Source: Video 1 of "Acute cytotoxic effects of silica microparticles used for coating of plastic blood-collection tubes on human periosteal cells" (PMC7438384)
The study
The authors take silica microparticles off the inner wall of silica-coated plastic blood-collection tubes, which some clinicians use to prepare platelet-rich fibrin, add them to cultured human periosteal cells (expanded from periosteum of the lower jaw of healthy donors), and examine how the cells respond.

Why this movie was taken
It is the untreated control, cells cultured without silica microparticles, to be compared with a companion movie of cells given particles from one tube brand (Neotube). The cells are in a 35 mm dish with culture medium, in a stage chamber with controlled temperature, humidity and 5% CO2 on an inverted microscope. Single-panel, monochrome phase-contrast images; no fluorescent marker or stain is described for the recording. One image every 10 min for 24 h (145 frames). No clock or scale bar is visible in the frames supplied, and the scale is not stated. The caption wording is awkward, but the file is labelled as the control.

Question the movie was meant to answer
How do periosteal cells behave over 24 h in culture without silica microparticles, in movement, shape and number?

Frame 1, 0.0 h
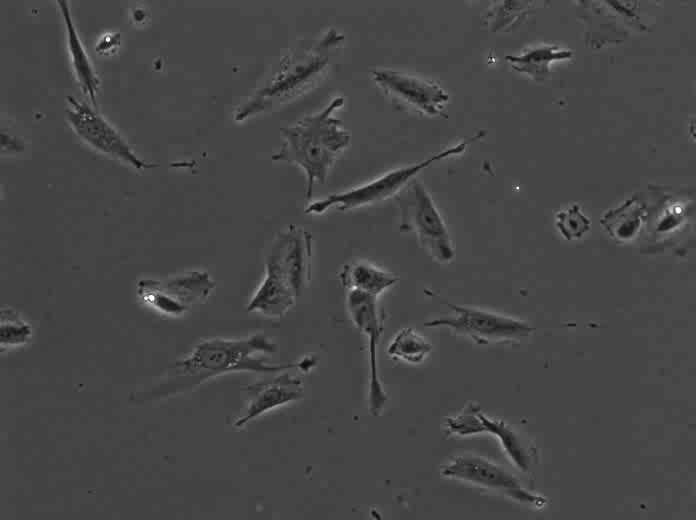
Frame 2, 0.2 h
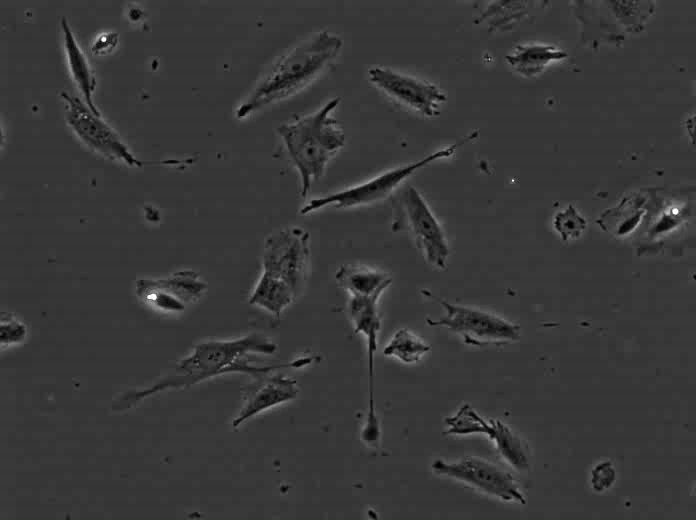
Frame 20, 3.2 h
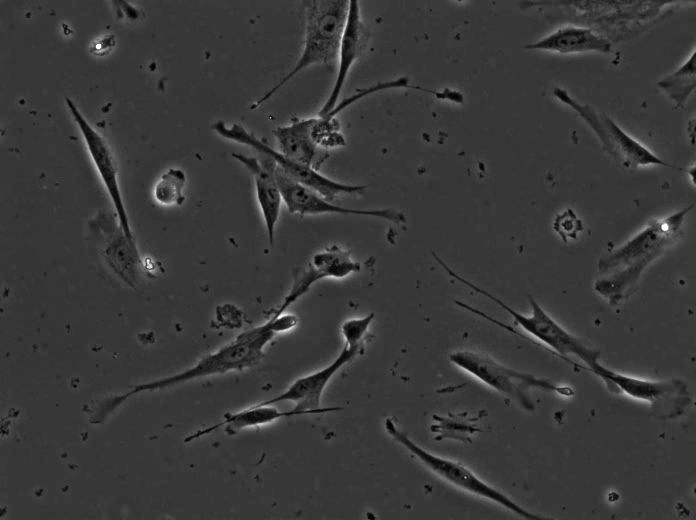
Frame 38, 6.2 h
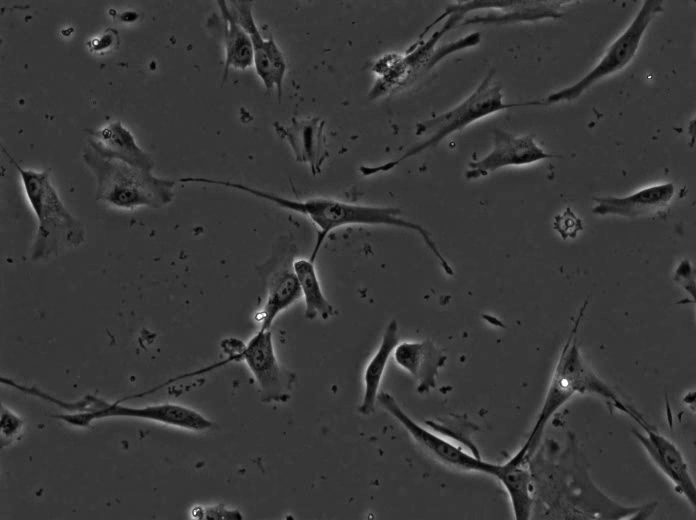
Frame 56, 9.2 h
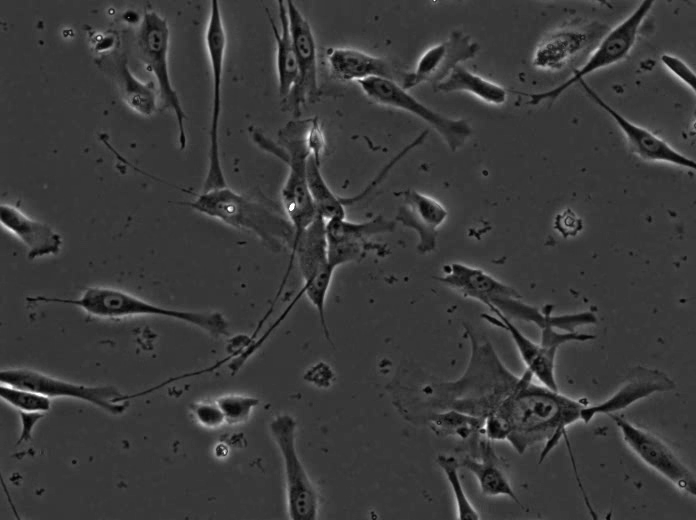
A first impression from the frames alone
A bright refractile sphere pair appears to pass from one periosteal cell to another. From 0.0 to 2.0 h the sphere pair rides on one broad cell. By 2.7-3.3 h the tip of a spindle from above overlaps that cell exactly at the spheres. At 4.0 h the spheres lie on the spindle's side, and by 4.7 h the spindle has crawled away with them while the broad cell sits higher up without them. If the identities hold, surface-bound or released cargo can change hands in untreated cells. The notes treat the spheres as attached to or inside one cell. In the silica arm, such handover would blur which cell first took up a particle. Known biology allows transfer of shed bodies or sticky debris between cells; direct cell-to-cell transfer here is inference.

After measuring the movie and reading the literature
Bright particle pair passes between three living cells
In an untreated culture, one pair of bright beads riding on a crawling bone-lining cell was carried off by a second cell that touched it and later by a third (2 changes of carrier in 3 contacts), and in the companion movie one silica rod changed carrier at a contact while other particles stayed put.

What could not be tested comes first: phase contrast cannot show whether the bright bodies lie on or in a cell, what they are, or whether a drop shorter than ten minutes occurred. What follows is one object in one movie, with one counterpart in the silica movie.

Periosteal cells in this untreated dish crawl over and past each other, and some carry bright bodies. A two-lobed pair begins on a broad cell left of centre while a long spindle approaches with clear space between. The spindle touches the cell at the pair from about 2.3 h and slides past; by 4.3-4.8 h the broad cell, followed by its nucleus, has moved away without the pair, which is on the spindle's flank. Distance to the broad cell's nucleus rises from 14-20 to 86 pixels; to the spindle's it falls from 57 to 10-21. The reported change of carrier is real.

The first reader missed the sequel. At 5.7-6.3 h the spindle, now compact, climbs onto a third cell. It then leaves downward without the pair, which travels up with the third cell and ends 11-18 pixels from that nucleus. Three cells held the pair in under seven hours. At a third contact it seems not to change.

Stage drift and repeated frames are excluded. Against a direct pass, the pair already lagged behind the first cell before the spindle took it, and the ring of pixels around it then shows little dark cell signal. A brief slip onto the dish is less likely but open, at about 15%.

In the silica movie a rod leaves its carrier and travels on with two adjoining neighbours, but four other contacts gave no change. In all, 3 of 8 hand-picked contacts changed the carrier, so contact permits exchange and does not ensure it.

The best explanation is mechanical: adherent cargo goes with the cell that grips it more strongly. The overlap, reversal of travel and new carrier are seen; surface position and grip are inferred. 'Released cargo' and regulated donation go beyond the evidence.

The paper says silica-treated cells migrate 'like carriers', but neither text, its five figures nor its captions report a change of carrier. The nearest opened work is lateral passing of dying-cell cargo among retinal glia; silica nanoparticles also cross between macrophages by nanotubes. New here is only the setting and the two-step series. The practical point is modest: a cell's particle load at 24 h need not record what that cell first took up.

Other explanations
1. Identity swap, the leaving spindle being the original carrier: 3%. Against: continuous nuclei of A and C and the open gap before contact.
2. Slipped onto the dish, then picked up: 15% for A to B, 7% for B to C. For: the lag behind A and the weak ring signal in f13-22; silica clusters are left on the dish and later collected (f53-83 of movie 2). Against: the pair is never seen stationary between carriers and stays in A's outline or halo by eye; the rod in movie 2 keeps moving with its new cells. A drop under 10 min cannot be excluded.
3. Internal cargo passed by release and re-uptake or a membrane tube: about 10%. For: the final place beside C's nucleus. Against: the bodies overlap broadly, and the cargo protrudes from the outline.
4. Flow or stage drift: below 2%; fixed debris moves at most about 1.7 px.

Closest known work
Nearest, PMC10820749 (opened, passages): in zebrafish retina dying-cell cargo passes from Mueller glia to microglia, with wrestling for targets and lateral passing to neighbours. Same: large cargo changes hands at contact. Differs: in vivo glia, phagocytic cups, identified apoptotic cargo.
PMC7600949 (opened, passages): silica nanoparticles pass between macrophages and to cancer cells through tunnelling nanotubes, possibly inside or on the tube; it cites the same team's silicon microparticle transfer between endothelial cells. Differs: smaller cargo, nanotubes, other cells.
PMC7461560 (opened, passages): dermal fibroblasts move to and engulf melanosome clusters; no passing between fibroblasts in the passages read.
PMC4536488 (abstract only): contact-dependent transfer of endocytic organelles and proteins.
Left as new: one visible serial change of carrier (two steps) in untreated periosteal cells, and one silica rod. No such case was found in ten searches of openly licensed abstracts, which is not proof of absence.

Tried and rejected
A third change in f61-65 was suspected; the nucleus that leaves without the spheres lies on the smooth path of another cell passing over, so C most likely keeps them; counted as a contact without change. A silica rod in f16-35 looked like a change but stays with its first carrier, and particles in f3-22 stay with one cell. A second bright sphere at the right edge of the control rides one cell to f43 and is no longer visible in f44; no claim. A silica cluster moved by cells in f42-51 was too crowded to assign. The threshold tracker lost the pair after f31 and was replaced by a motion-predicting one. The ring test for contact with a cell is inconclusive in f13-22. Blob tracks (8 control, 60 silica) only chose places to look; 24 silica tracks were viewed as strips, so no rate is given.

